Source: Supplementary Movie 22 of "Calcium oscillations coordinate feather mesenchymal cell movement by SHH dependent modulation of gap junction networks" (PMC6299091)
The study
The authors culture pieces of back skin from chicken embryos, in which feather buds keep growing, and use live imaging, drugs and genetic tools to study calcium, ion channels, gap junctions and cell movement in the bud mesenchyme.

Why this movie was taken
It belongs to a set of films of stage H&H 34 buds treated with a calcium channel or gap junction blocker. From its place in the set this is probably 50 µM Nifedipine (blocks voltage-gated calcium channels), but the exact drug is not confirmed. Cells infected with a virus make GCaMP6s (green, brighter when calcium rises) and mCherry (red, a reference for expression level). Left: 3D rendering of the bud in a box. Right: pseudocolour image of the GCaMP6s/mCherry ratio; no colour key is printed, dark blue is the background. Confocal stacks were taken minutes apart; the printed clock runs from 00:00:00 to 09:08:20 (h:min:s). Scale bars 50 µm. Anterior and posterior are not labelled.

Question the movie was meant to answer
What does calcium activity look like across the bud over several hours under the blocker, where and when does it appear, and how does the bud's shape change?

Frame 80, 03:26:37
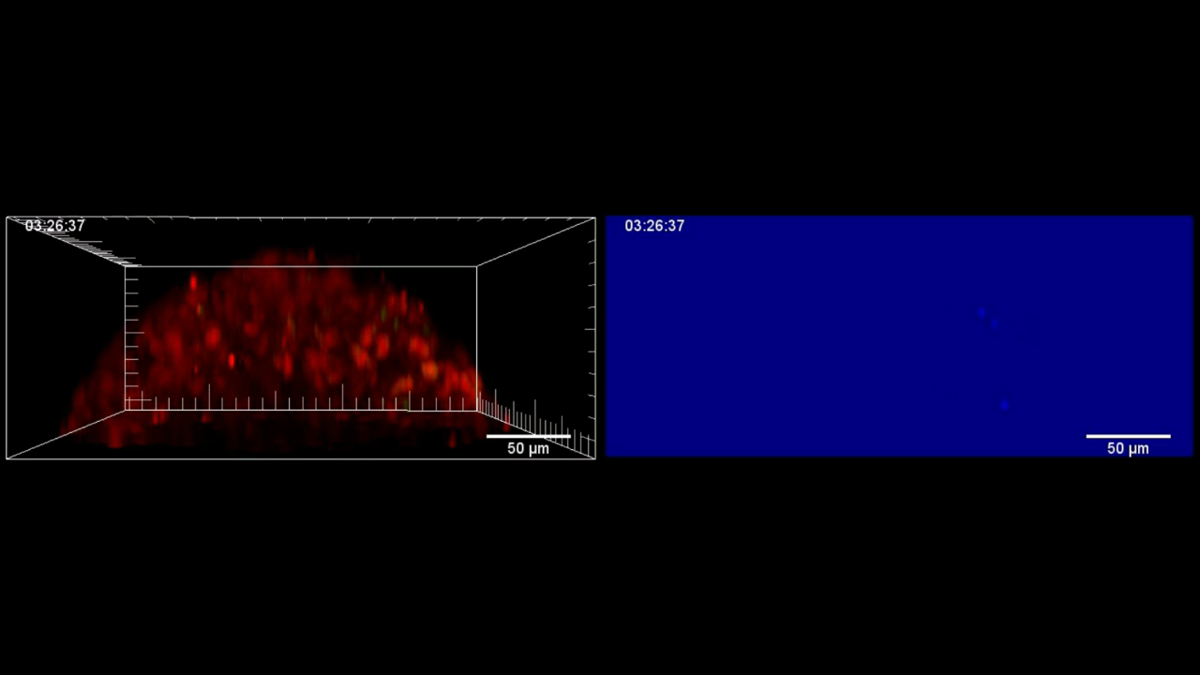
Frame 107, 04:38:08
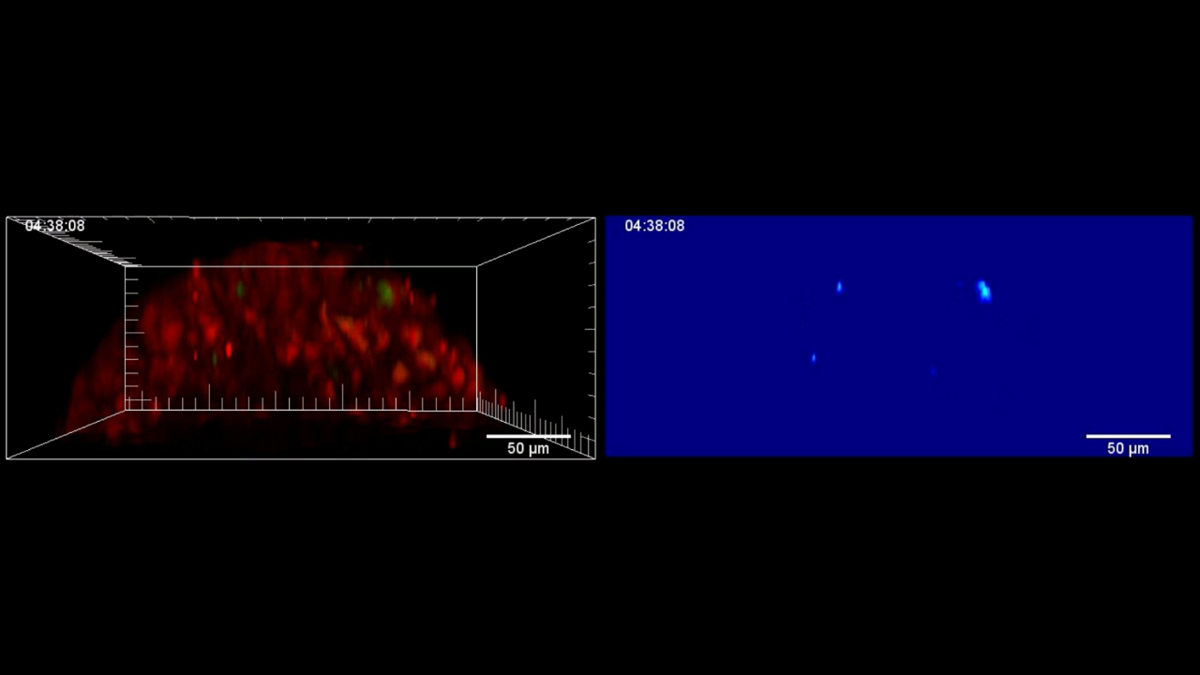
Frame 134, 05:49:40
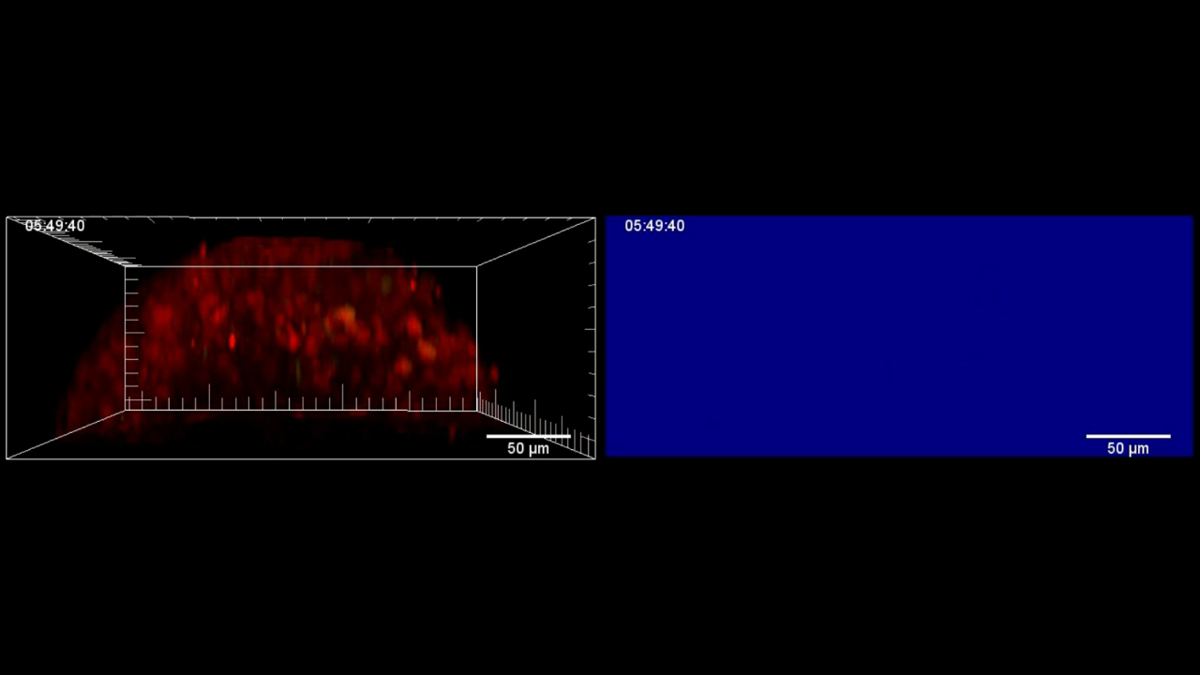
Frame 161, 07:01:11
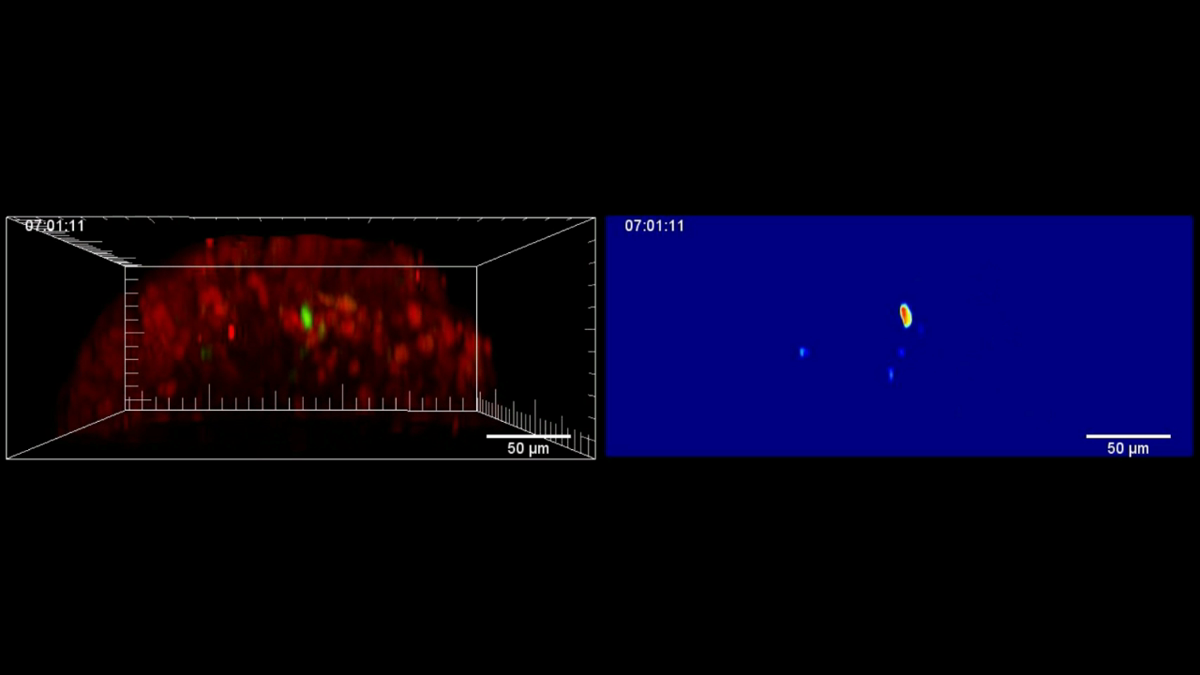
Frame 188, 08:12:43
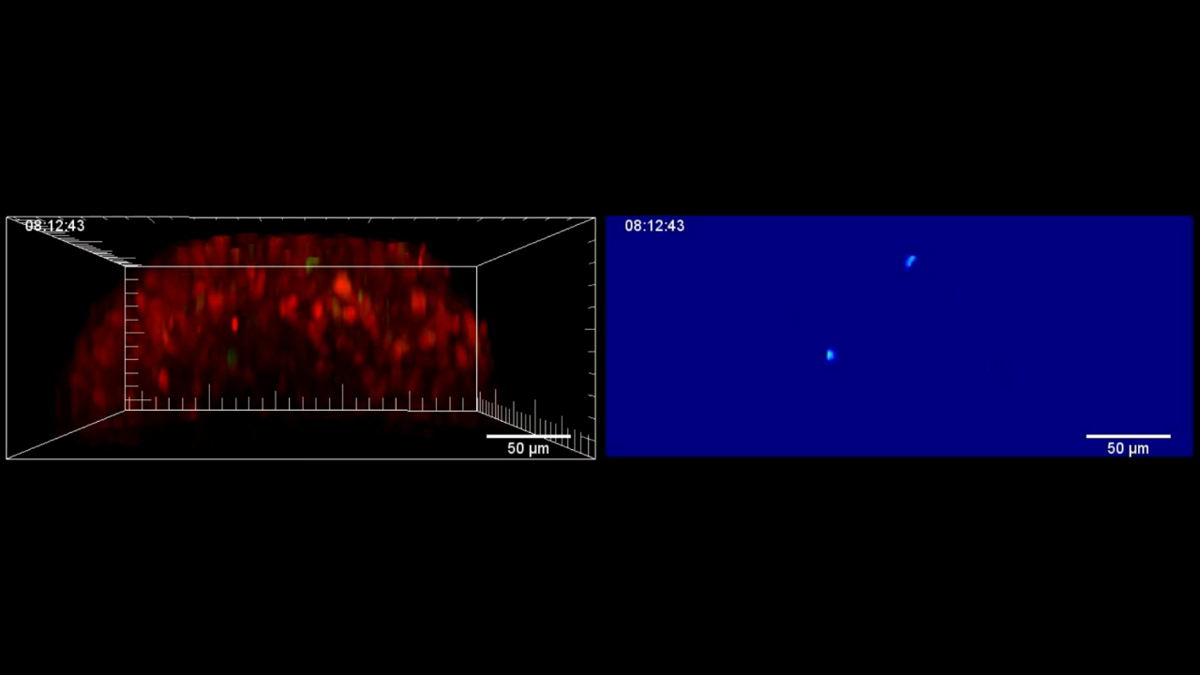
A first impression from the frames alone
At 5 h 58 min widely separated basal sites light in the same stack at almost the same height: possible fast, wide event caught by only a few slices. At 5 h 57 min 37 s the ratio map shows a spot at one basal edge, a stronger one near the centre and faint ones toward the other edge. They span nearly 200 µm but lie at almost the same level. In the close-up the strongest is a thin flat band at the bottom of the volume. The map is empty in the sampled stacks before (5 h 50 min) and after (6 h 13 min), and the notes say the sites are gone eight minutes later. Slices in a stack are acquired at different times. A brief synchronous event lasting seconds would therefore appear as a layer at one depth. If so, coordinated activity might persist under the blocker and be missed by the sampling. An edge-of-volume or single-slice intensity artefact is at least as likely.

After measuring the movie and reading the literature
Sparse calcium blips at the imaged volume's floor
In a feather bud said by its legend to be treated with a calcium channel blocker, two or three places low in the bud light up in the same scan, but one had begun to light a scan earlier and the thin flat look of the brightest matches a red object that was already there, so nothing here requires a fast bud-wide event.

The legend list names this film as a stage 34 bud under Nifedipine in which "only sparse Ca2+ transients were observed". The question was whether a row of basal lights at 5 h 58 min hides a fast, wide event. The decisive tests, raw slices with their times and fast imaging of one basal plane, cannot be run here.

The lights are real, in 1 of 70 stacks. Frames 137-139 are that single stack. Four blobs lie within about 7 pixels of screen height and span about 190 um by the scale bar. Green at the strongest rises from 2 to 60 and falls back in the next stack while its flanks do not change. None of the 42 other stacks after 3 h 30 min has a floor-level blob above threshold.

Two facts weaken the reading. First, the thin flat band, which suggested a flash caught in few slices, follows a red object already there. In 11 of 11 earlier stacks red occupies nearly the same width, and its lower edge lies at the same place in 10 of them (seen). That the cell is cut by the bottom of the volume is my inference. One early floor site is also flat, over six stacks or about 40 minutes, so a flat floor signal need not be brief; but it is only one site. Second, the left place begins one stack earlier: its green is already up at 5 h 50 min with a ratio too faint to see. Not every place is new in this scan.

What remains is two or three transients in one stack. Some evidence goes the other way. Unmerged blobs look unusually level (P = 0.004); treating neighbours as one cell gives P = 0.19. Both tests are post hoc and screen height mixes depth with perspective. Red at the band rises about 20% in this stack, so a small shift of the cell may contribute, although green rises far more. No distinct red object is seen under the right specks.

The same measurement found no flat floor blobs in the PMA film and three isolated ones in the control.

The paper reports sparse transients under blockers and fast sporadic ones in untreated buds, and its reviewer reply admits minute-scale limits in explants and gives about 24 s for fast transients. In rat kidney mesenchyme irregular, rarely synchronized transients persist in 50 uM nifedipine.

Verdict: observation partly confirmed; the coordinated-event reading is not supported, though one stack cannot exclude it. The ordinary reading, a few sparse cell transients, is preferred at about 75%.

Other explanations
1. Fast synchronous event caught by a few slices (first reader): about 8%. For: one-stack duration at centre and right; unmerged shuffle P=0.004; the paper's fast transients average about 24 s against a scan of about 2 min. Against: red object of the same outline beforehand in 11 of 11 stacks; left place starts a stack earlier; merged P=0.19; no repeat in 69 other stacks. Order within one stack cannot be read.
2. Small z shift or cell movement bringing bright cells across the volume floor: about 12%. For: band red also rises about 20% (56 -> 69 -> 56) with a sharper lower edge in this stack, and the red-green correlation peaks at 0.96. Against: green rises about 30-fold, the red object was already in view, vertical offset into this stack 0.04 px (offset into the next stack 0.48 px).
3. Slice-wide laser, gain or offset artefact: about 5%. For: total red rises slightly (36.92 -> 37.32), but it keeps rising afterwards; strip red 14.99 -> 15.46 -> 14.97. Against: strip green 0.68 -> 0.62 -> 0.64; band flanks unchanged, only discrete spots change.

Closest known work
PMC6299091 (source; opened in parts): same film, sparse transients under Nifedipine and fast mosaic transients in untreated buds reported. PMC6404591 (rat embryonic kidney mesenchyme at 0.5 Hz; passages opened): irregular, stochastic transients, little or no effect of 50 uM nifedipine, rarely synchronized between cells. Same: uncoordinated mesenchymal activity under the same drug and dose. Different: kidney, dye, fast imaging, store dependence shown. PMC12274442 (Xenopus skin; abstract only): calcium transients in emerging progenitors, different question. Left as new: only the dating of one coincidence in one stack, with no established biology.

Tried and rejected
Repeated or spliced frames: stacks held for 3 frames, no splice seen at the event. Slice gain jump: flanks and floor strip essentially unchanged. Large z jump into this stack: 0.04 px. Height coincidence: P=0.004 raw, 0.19 after merging neighbours. 'Flat blobs cluster at the floor' as a general rule: rejected as too wide, since outside the event all 6 flat floor blobs are one site. Red outline match: not fully specific, 6 of 300 window positions along the strip correlate as well or better; the best is 337, next to the true 340, and the list of the others was not printed. Placing sites on the floor by perspective: inconclusive, XY outline mask unreliable. First comparison run ran out of memory, redone.

